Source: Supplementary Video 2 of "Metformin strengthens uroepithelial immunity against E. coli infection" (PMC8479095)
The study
The authors treat cultured human bladder-lining (uroepithelial) cells with the antidiabetic drug metformin and test what it does to their innate defences against uropathogenic E. coli, including whether the ion channel TRPA1 is involved.

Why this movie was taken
It is one of four calcium recordings, and here the cells have no drug pretreatment. TERT-NHUC cells (telomerase-immortalised human uroepithelial cells) are loaded with the calcium indicator dye Fluo-4 AM (green, brighter when calcium rises). During the recording the TRPA1 activator AITC (allyl isothiocyanate) is added, followed by the calcium ionophore ionomycin; a printed label gives AITC 300 µM and ionomycin ("Iono") 1 µM. The exact addition times are not stated in the text; follow the on-screen labels. Single panel, live confocal imaging, 63x oil objective, 1.56 s per frame; the printed clock runs from 0 to 469.56 s. Playback is 20 frames per second. No scale bar is given.

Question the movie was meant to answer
Does calcium in uroepithelial cells change when AITC is added, and if so when, where and in which cells, and how does this compare with ionomycin?

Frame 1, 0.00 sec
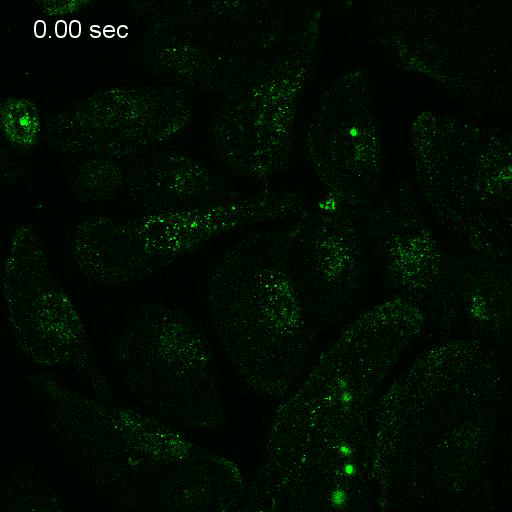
These urothelial cells, immortalised with telomerase, sit at rest as a loose patchwork of flattened, elongated cells with gaps still open between some neighbours. In the bladder, such cells form the barrier to urine and are among the first to meet uropathogenic bacteria. Resting cells generally hold cytosolic calcium near 100 nM, some ten-thousandfold below the outside, by pumping it out across the plasma membrane and into the endoplasmic reticulum, so opening even a few channels can deliver a strong signal. TRPA1 is one such calcium-permeable cation channel, and AITC opens it by covalently modifying cysteines on its cytosolic side. Ionomycin will later carry calcium across membranes without needing any channel, testing whether each cell's dye can still respond.

Fluo-4 is dim throughout most cell bodies, consistent with low resting calcium, and no cell stands out with a diffuse cytosolic rise. The grainy clusters in many cells, densest in one tapering cell, are probably dye trapped in perinuclear organelles such as endosomes or lysosomes rather than local calcium signals. A small rounded cell is brighter, perhaps because it is stressed or thicker. Because Fluo-4 is not ratiometric, each cell is best judged against its own baseline.

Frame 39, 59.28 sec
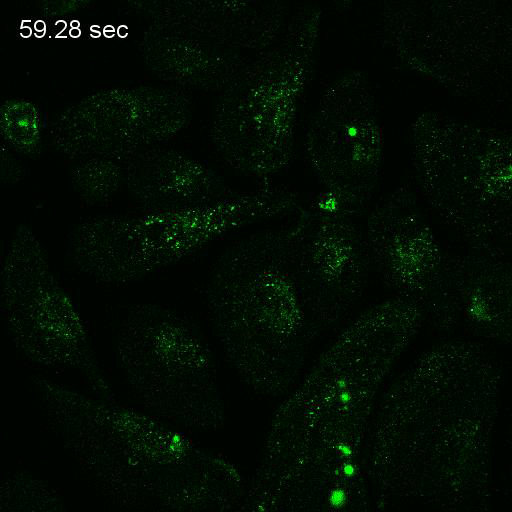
The urothelial cells hold their calcium at rest through this first minute: no cell shows a diffuse Fluo-4 rise or a spreading wave, and no drug label has appeared. Pumps are presumably balancing the small resting leak, giving each cell a quiet baseline for judging AITC. If anything, the diffuse signal fades slightly, as at the blunt end of the tapering cell, more likely from bleaching or slight focus drift than from a real calcium fall.

The bright grains persist for tens of seconds while slowly rearranging, most clearly in the tapering cell. One in the elongated lower-left cell becomes a compact bright spot from about 39 s and stays. Local calcium puffs typically vanish within about a second, so this supports dye held in organelles, probably vesicles that move, cluster or drift into the focal plane.

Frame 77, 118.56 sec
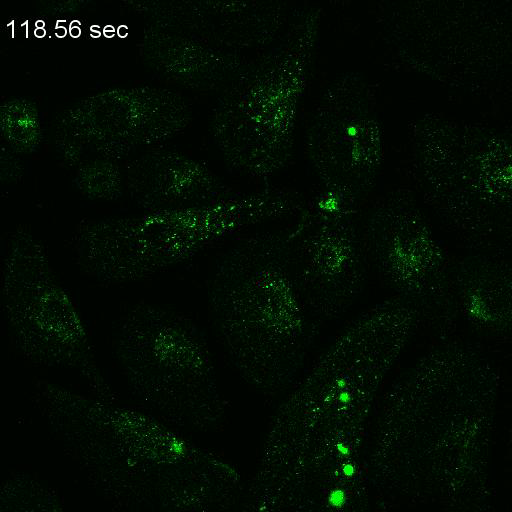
The urothelial cells stay quiet for a second minute: no cell shows a diffuse Fluo-4 rise or a wave passing to a neighbour, and still no drug label has appeared. Nearly two minutes without a spontaneous transient suggests that influx and pumping remain balanced, so a later abrupt rise would be hard to put down to ongoing oscillations.

What moves is the organelle-held dye. Grains in the tapering cell regroup without leaving its central zone, while the large round bodies in the big lower cell barely shift, as expected if small vesicles are carried or jostled more easily than bulky compartments. In the far-left and upper-left cells, grains now more clearly surround a dim oval, probably the nucleus, which fits a perinuclear location. The small rounded cell loses part of its bright rim; a slight change of focus or shape explains this more readily than a calcium fall.

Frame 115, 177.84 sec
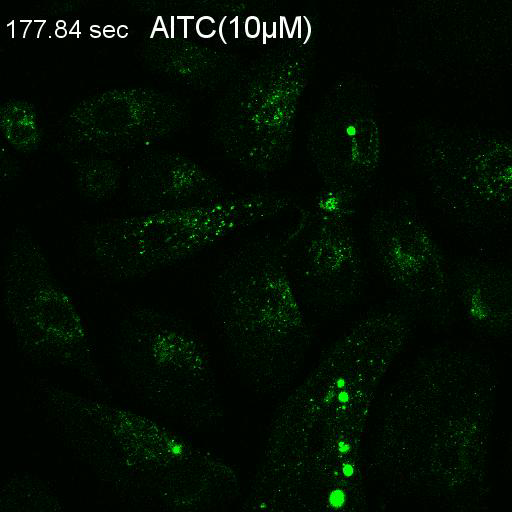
The urothelial cells answer their first AITC weakly and briefly. The label appears at 154 s and reads 10 µM, well below the 300 µM given in the background, so a stronger dose may follow. From about 160 s the perinuclear grains brighten by roughly 10–15% in most cells, while the diffuse Fluo-4 signal gains only about 5%; both peak near 170 s and are already easing by 178 s. Most cells change together and no wave starts at an edge or crosses to a neighbour, as expected for a drug arriving through the bath.

AITC crosses membranes readily, so a small calcium entry through TRPA1 is a reasonable reading. The paper's companion recordings support it: 10 µM AITC gives no such bump at this time in cells pretreated with a TRPA1 inhibitor, and adding metformin alone gives none either. The change is still so small that a slight focus shift during addition could contribute. Influx probably only just outpaces buffering and pumping, because functional TRPA1 is sparse or the dose is low.

Grains beside the round body in the upper-right cell now outline an elongated dim area, more likely through vesicle movement or focus than signalling.

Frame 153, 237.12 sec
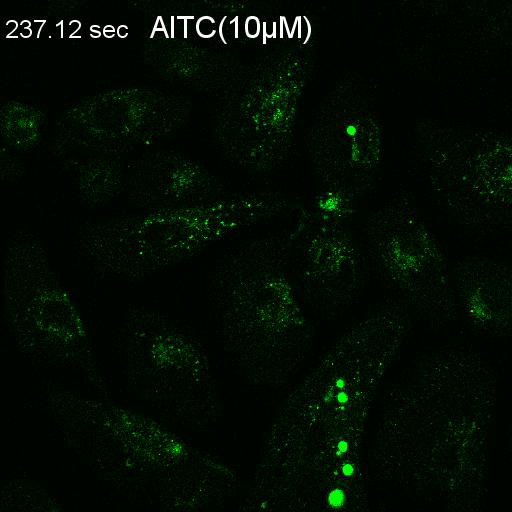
The urothelial cells let the small 10 µM response lapse. Grain and diffuse Fluo-4 signals fall back from the 170 s peak to about their earlier level by roughly 200 s, and the diffuse signal then sinks a little lower although AITC is still present; no cell brightens again and no wave passes between neighbours. Pumps and stores clearing a brief entry would do this, and so would channels that desensitise: in sensory neurons, low AITC gives calcium signals limited by desensitisation (PMC9865456). This movie cannot tell the two apart, and bleaching probably explains the slow fall below the starting level. Because the response ended while the label stayed, slow mixing is a weak explanation for its small size. A higher dose and ionomycin remain the informative tests.

Organelle-held dye keeps rearranging. In the big lower cell, small bodies shift around a larger round one, suggesting crowded, mobile compartments, perhaps vesicles or lipid droplets. The compact spot in the elongated lower-left cell dims and blurs from about 198 s, probably as its vesicles disperse or leave the focal plane, since no surrounding calcium change accompanies it.

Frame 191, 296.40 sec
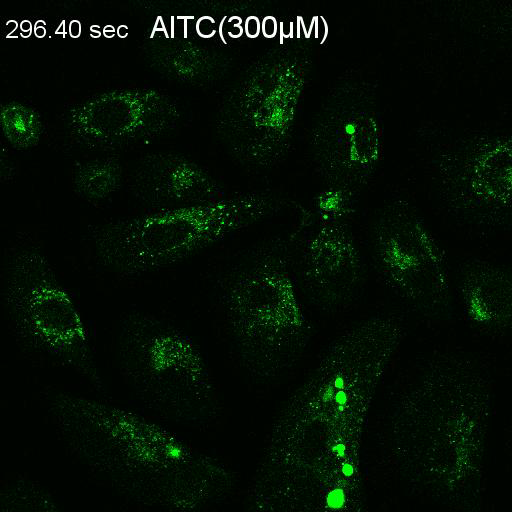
The urothelial cells respond clearly once the AITC label steps from 10 to 300 µM at 271 s. From about 278 s Fluo-4 brightens around most nuclei, and by 296 s the perinuclear grains are about 60% brighter on average, with no wave passing between cells. The small rounded cell at the left edge, the far-left cell and the oval upper-left cell roughly double; others gain less.

The cytosol shares in the response more modestly. Diffuse signal away from the grains climbs by about 20–30% in most cells, more in the two small round cells, and the dark nuclear areas of some cells lift slightly too. This timing fits calcium entry through TRPA1 opened by the higher dose, perhaps amplified by store release. The companion recording with TRPA1 inhibited shows a diffuse rise of similar size, however, so that part need not come through TRPA1.

The larger gain in the grains suggests that dye held in organelles reports calcium taken up there. A focus shift on addition could also contribute: several round bodies in the big lower cell change outline, and the compact spot in the elongated lower-left cell sharpens again.

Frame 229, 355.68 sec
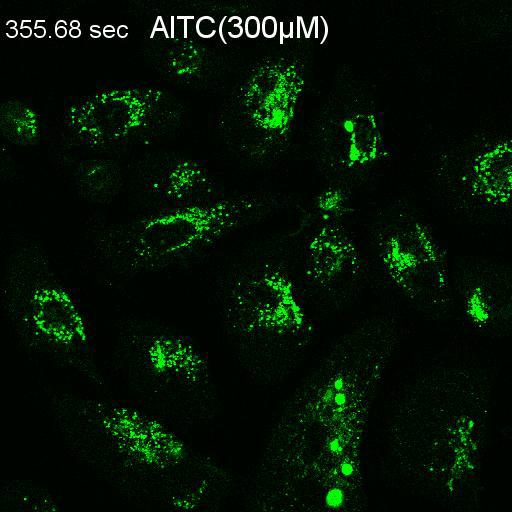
The urothelial cells now split their response to 300 µM AITC: the cytosol quietens while the perinuclear organelles go on brightening. The small diffuse rise peaks at about 296–303 s and then falls most of the way back by about 340 s, whereas the grains rise steeply until about 335 s and then nearly level off, at about three times their earlier brightness in most cells. Similar timing in separate cells, without a wave, fits a drug arriving through the bath.

One reading is that a brief cytosolic load is cleared partly into organelles that hold Fluo-4. TRPA1 has also been described on lysosomes of sensory neurons (PMC12144653). Alternatively, AITC, a thiol-reactive electrophile, could alter organelle pH and hence dye brightness. A focus shift alone is unlikely, because grain and diffuse signals move in opposite directions, and in the companion recording with TRPA1 inhibited the same dose does not produce this grain surge.

The cells also begin to bleb. Faint round protrusions appear at several rims from about 315 s, including the top of the upper-right cell and, later, the blunt end of the tapering cell. AITC stress on the cortex is a likely cause. The small left-edge cell's diffuse gain fades while its grains stay bright, and the lower-left cell's compact spot is lost among brightening grains. The large round bodies change little, perhaps because their signal is saturated.

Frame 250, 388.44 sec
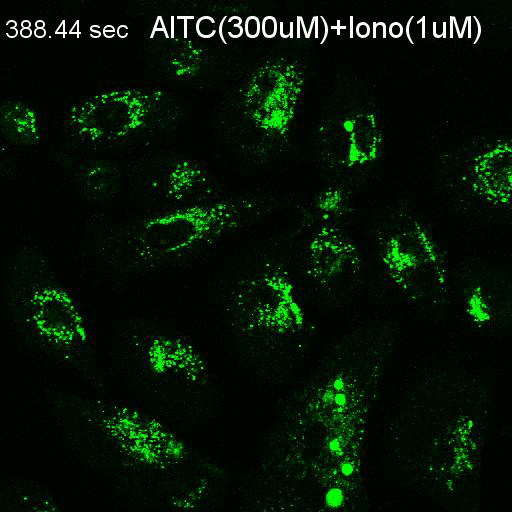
The urothelial cells hold the plateau reached under 300 µM AITC: their perinuclear organelles stay bright, gaining only a few percent, while nuclei and peripheral cytoplasm stay dim and steady, with no wave or new cytosolic rise. AITC remains in the bath and binds TRPA1 covalently, so a plateau could reflect lasting channel activity balanced by extrusion and organelle uptake. A lasting change in organelle pH would look just as steady, so the plateau does not separate these explanations. The faint blebs around several cells persist and become slightly easier to see, so the cells do not repair them while AITC stays.

The ionomycin label appears only now, at 388 s, and no cell has visibly responded yet, so the ionophore has probably not mixed or entered membranes enough. If cytosolic dye is working, calcium carried in by ionomycin should brighten the whole cell, including the nucleus. Ionomycin works poorly at acidic pH, so lysosomal grains might respond less directly.

The small rounded cell at the left edge keeps bright grains against a low, steady diffuse signal.

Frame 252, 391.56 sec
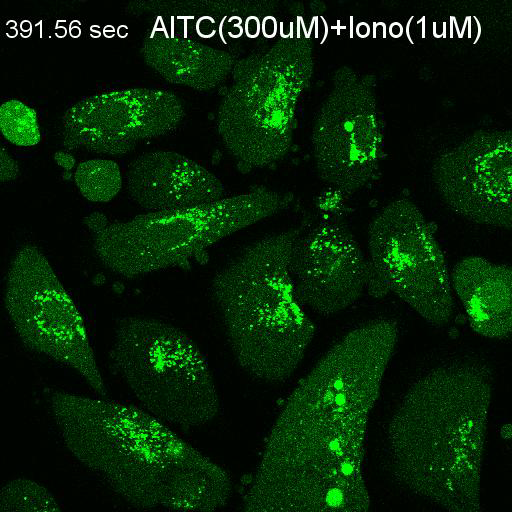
Ionomycin now floods the urothelial cells with calcium. By 390 s diffuse Fluo-4 brightens in most cell bodies, and by 391.6 s nearly every cell shows its full outline, with nuclei filling in because calcium and free dye pass through nuclear pores. The rise takes only seconds and goes far beyond the 20–30% gain under AITC. The cells respond almost together without a wave, as expected if the ionophore reaches each one through the bath, carrying calcium across its membranes and probably also emptying the ER. At 390 s the right-edge and big lower cells are already more than halfway up, while the oval upper-left cell and the small left-edge cell have barely started; that spread is within about one frame, so line-by-line scanning may account for much of it.

Cytosolic dye therefore works, even in the small left-edge cell, whose earlier dimming was not loss of dye. This strengthens the view that 300 µM AITC gave no comparable cytosolic rise. The perinuclear grains change less than the cytosol.

Calcium also makes the blebs around several cells plain. They appear too quickly to have grown now, and many sit where faint protrusions were already visible under 300 µM AITC, so ionomycin has mostly revealed rather than caused them.

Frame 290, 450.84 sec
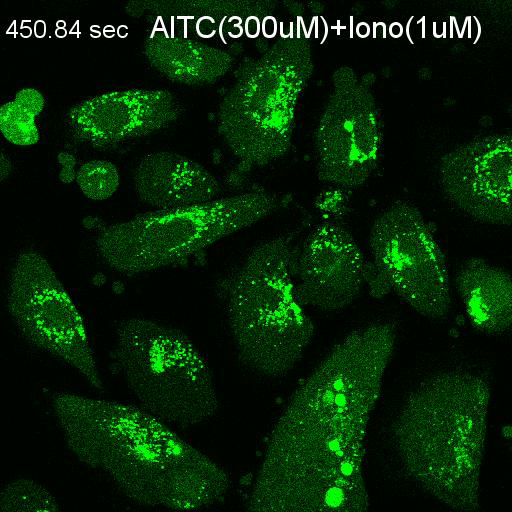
The urothelial cells are partly bringing down the calcium load delivered by ionomycin. Diffuse Fluo-4 peaks at about 398–404 s, four to eight times its level just before ionomycin, then slowly falls in every cell while staying above that level. Pumps and mitochondrial uptake probably now oppose continuing entry, while any ER contribution runs down; bleaching or dye loss could add to the fall. The decline is uneven: the right-edge cell has lost about half of its rise, whereas the big lower cell and its lower neighbours keep about three quarters or more of theirs. As the diffuse signal falls, nuclei again look darker than the grain-filled zone around them, clearest in the oval upper-left cell and the tapering cell.

The small bright cell at the left edge pushes out a large bleb between about 402 and 407 s, which enlarges by 421 s and then persists. Calcium-driven actomyosin contraction or detachment of membrane from cortex could cause this, so not all blebs predate ionomycin. Most outlines also draw inward, notably in the oval upper-left and central cells, consistent with contraction, although focus drift or dimming thin edges could contribute.

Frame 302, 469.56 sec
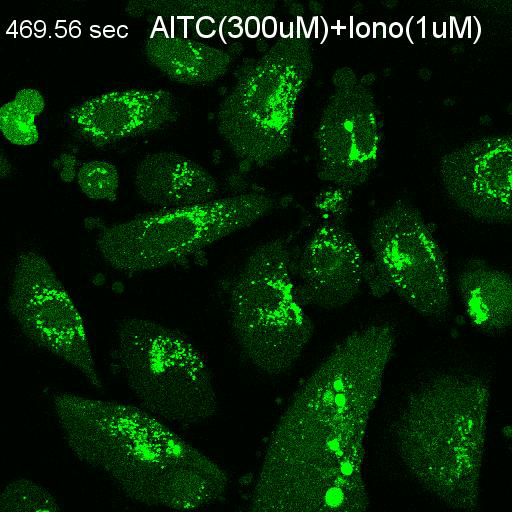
The urothelial cells end the recording still loaded with calcium, their fast response to ionomycin over. Diffuse Fluo-4 drifts lower in every cell, by about 5–20% since 451 s, fastest in the right-edge cell and slowest in the big lower cell. Cells keep roughly 40–70% of their peak rise, as expected if pumps oppose an ionophore that keeps carrying calcium in; bleaching or dye leakage could account for part of the fall. In the small round cell beside the oval upper-left cell, diffuse signal dims, grains stand out, and a small bump appears at its rim, perhaps a new bleb or a slight focus change. Older blebs largely persist, so cortical damage has not visibly reversed.

Across the movie, 10 µM AITC gave a faint, brief rise, 300 µM gave a small passing cytosolic rise with a large lasting perinuclear one, and ionomycin gave a fast, whole-cell rise. In companion recordings, cells pretreated with a TRPA1 inhibitor or with metformin lacked the large perinuclear surge. TRPA1 therefore probably contributes to it, though these are single fields of different cells, and what the dye reports inside the organelles, calcium or pH, remains unknown.

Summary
Urothelial cells keep cytosolic calcium low by pumping it out and into stores, so opening TRPA1, a calcium-permeable channel, could deliver a signal. Here the cells rested without a diffuse Fluo-4 rise until AITC, although perinuclear grains sharpened and peripheral signal faded slowly. AITC at 10 µM, labelled from 154 s, gave a faint rise in most cells that peaked near 170 s and was gone by about 200 s. After the step to 300 µM at 271 s, diffuse signal rose by about 20–30%, peaked at 296–303 s and mostly fell back, while perinuclear grains climbed to about three times their earlier brightness and nearly levelled off from about 335 s. Faint blebs appeared from about 315 s. The ionomycin label appeared at 388 s. By 391.56 s calcium had risen through nearly every cell, including nuclei, with no sign of cell-to-cell spread. Diffuse signal peaked around 398–404 s, four to eight times its level before ionomycin, then fell partway, probably as pumps opposed continuing entry; bleaching or dye loss could contribute. One cell grew a large new bleb and most outlines drew inward. Cells kept about 40–70% of their peak rise at 469.56 s.

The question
Calcium-dependent signal does change with AITC, but mostly not as a large cytosolic rise. At 10 µM the change is brief and near the limit of detection (177.84 s). At 300 µM nearly every cell responds from about 278 s, with a small passing rise in the cytosol (296.40 s) and a large, lasting one in perinuclear organelles (355.68 s). Ionomycin's faster, whole-cell rise (391.56 s) shows that cytosolic dye works. The companion recordings act as controls: cells pretreated with the TRPA1 inhibitor A-967079 or with metformin do not show the perinuclear surge, which fits TRPA1 involvement. The inhibited cells still show a diffuse rise of similar size at 300 µM, so that part is not shown to depend on TRPA1. Each condition is one field of different cells, and no vehicle-only addition is shown.

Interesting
First, the cytosolic signal falls while the organelle signal keeps rising. Organelles may take up the calcium that enters, or AITC may change their pH. I am confident of the opposite trends, but not of the cause. Organelle markers, targeted calcium and pH sensors and a vehicle control would test it.

Second, blebs form under 300 µM AITC, before ionomycin, and ionomycin then makes them easy to see. Some also form with TRPA1 inhibited, so thiol-reactive damage to the cortex is a better guess than calcium entry through this channel. I am fairly confident of the timing, which rests on very faint signal, but not of the mechanism. A membrane dye and F-actin reporter, with AITC alone, TRPA1 knockout and myosin inhibition, would tell.

Third, ionomycin lifts these cells' signal less than in the companion recordings, where far more of the cell area reaches the top of the display. Perhaps AITC left more dye in organelles or drained stores beforehand; different dye loading or detector settings could also explain it. A ratiometric cytosolic dye, with ionomycin given with and without prior AITC, would test this.

